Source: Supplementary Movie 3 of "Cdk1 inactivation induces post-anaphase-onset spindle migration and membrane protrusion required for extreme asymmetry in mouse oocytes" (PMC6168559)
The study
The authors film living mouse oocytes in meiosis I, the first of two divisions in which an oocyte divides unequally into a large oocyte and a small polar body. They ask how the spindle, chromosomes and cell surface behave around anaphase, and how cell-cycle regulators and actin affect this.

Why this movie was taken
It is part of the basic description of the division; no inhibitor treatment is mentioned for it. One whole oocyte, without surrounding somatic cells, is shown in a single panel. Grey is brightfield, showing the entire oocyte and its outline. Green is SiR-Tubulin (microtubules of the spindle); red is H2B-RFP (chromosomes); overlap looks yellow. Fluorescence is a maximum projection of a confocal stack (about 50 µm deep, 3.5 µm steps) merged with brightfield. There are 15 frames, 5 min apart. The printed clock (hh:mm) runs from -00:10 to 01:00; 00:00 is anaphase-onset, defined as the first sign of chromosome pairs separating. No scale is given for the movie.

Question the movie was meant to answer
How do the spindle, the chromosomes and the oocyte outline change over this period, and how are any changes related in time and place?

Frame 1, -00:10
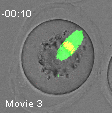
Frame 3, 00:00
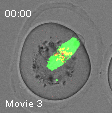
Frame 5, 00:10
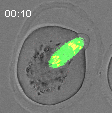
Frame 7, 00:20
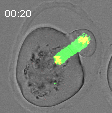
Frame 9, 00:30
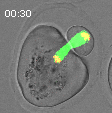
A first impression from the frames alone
After separation starts, the spindle slides outward as one body with little elongation. Seen: between 00:05 and 00:20 both poles move outward while pole-to-pole length hardly changes and the granules drift slightly the other way. The bulge swells in the same interval. Established: mouse spindles move toward the cortex before anaphase in an actin-dependent way, and anaphase B usually separates poles by elongation. Inference: a distinct post-anaphase transport step delivers the outer set into the bulge, driven by cytoplasmic flow, an actin push or cortical suction. The counter-drift of the granules is what a return flow would look like.

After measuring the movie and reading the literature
Dividing spindle slides outward after chromosomes separate
In this mouse egg, once the chromosomes begin to part, the whole spindle shifts outward at nearly constant length into the bulge that becomes the polar body, which is the central result of the paper the movie comes from.

What could not be tested comes first: these are 2D projections every 5 min, so there is no 3D pole tracking, no flow tracer and no force measurement. The cause is not tested by this movie.

What is seen: from 00:05 to 00:20 both spindle poles of this oocyte move outward together (outer 11.1 px, inner 9.4 px, chromosome midpoint 10.3 px), while length rises only from 39.4 to 41.1 px. The neighbouring oocyte and zona stay put. Measured from the rear cortex the inner pole gains 12-14 px. Tilt cannot make a stationary pole move in projection.

Three measurements narrow the first reader's account. Most lengthening happens just before, between -00:05 and 00:00, and in that step the midpoint drops 6.3 px inward, so about a third of the later slide recovers it; the net gain over the pre-anaphase position is about 9 px. The chromosomes are not carried rigidly: the inner set moves only 1.9 px. And the granule counter-drift (5.6-7.1 px) is mostly the cell body receding, about 4.2 px; a fluorescent speck there moves only about 2 px.

In the other movies, the clean slide is seen in 1 of 4 where migration is expected: Movie 28, Y-27632, with both poles moving about 18-21 px as length falls. In Movies 30 and 2 it is mixed with elongation and is largely recovery from the inward step; Movie 6 shows it only from 00:20, while the spindle shortens. With cytochalasin D, 1 of 1, there is elongation without a slide to 00:10. My counts therefore support the claim for this oocyte and one other, not for every oocyte opened; the wider claim rests on the paper.

The paper reports it directly. Fig. 1f marks 'spindle migration' on this oocyte from 00:05 to 00:25, and Fig. 1b,g-i plot length, pole and midzone displacement. Its text gives 8-9 um of travel beyond elongation, repeated with MAP7 in Supplementary Fig. 2. Migration fails with cytochalasin D in 29 of 29 and persists in 30 of 35 with CK666 and in 5 of 15 with SMI-FH2. A later paper from the group measures the speed.

Verdict: observation confirmed. A distinct post-onset step is supported by the paper. Actin dependence is shown there; a push is inferred; flow as driver and cortical suction are not supported here but not excluded. The only unreported leftovers, an inward step in 3 of 4 near-cortex oocytes and a small granule flow, may be geometry.

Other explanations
1) Hidden elongation by tilt: a fixed inner pole would stay fixed in projection, yet it moves 9.4 px. 3%. 
2) Loss of microtubules beyond the inner chromosomes: for, the inner set moves only 1.9 px and nears the mask edge; against, midpoint and outer pole also advance. Contributes to the inner-pole value; 7% as sole cause. 
3) Stage drift or cell movement: neighbour and zona fixed. 1%. 
4) Recovery from the inward step at onset: for, midpoint -6.3 px then return, and in Movies 30 and 2 most of the later gain is recovery; against, main movie still nets about 9 px. Explains part, about a third here. 
5) Streaming drives the spindle: granules do move oppositely, but mostly with the rear cortex; CK666 leaves migration in 30 of 35, while streaming in pre-anaphase migration is Arp2/3-driven. Not excluded, 10-15%. 
6) Cortical suction or relaxation: for, in Movie 28 the membrane is already slightly raised at 00:45 before the pole fills it, and in the main movie a small empty bulge lies ahead of the pole at 00:00; against, the paper finds no sustained protrusion without a spindle (16 of 16 and 21 of 21). 15-20%.

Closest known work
PMC6168559 (source, opened): same oocyte, same measurement, same conclusion, with larger counts. Left over: granule tracking and the inward step at onset, neither established. 
PMC7341875 (passages opened): same lab, post-onset spindle speed rises about 8-fold, pole and midzone displacement plotted; adds Nampt. 
PMC6959240 (passages opened): actin push and Arp2/3 streaming before anaphase; different stage. 
PMC3179692 (passages opened): meiosis II, protruding cap drags a spindle pole; different division. 
PMC8448345, PMC4966953: listed by search only, not opened.

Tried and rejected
Outline segmentation failed once the bulge formed. Texture centroid of granules unstable (14), replaced by patch tracking (15). Left zona window followed the cell edge (5). Single-ray rear cortex unreliable in Movies 30 and 6 (28), replaced by circle fits (41), which weakened the repeats in Movies 30, 2 and 6. Circle fit in the main movie fails after 00:15. My earlier statement that Movie 28 slides well before the cortex responds is withdrawn.

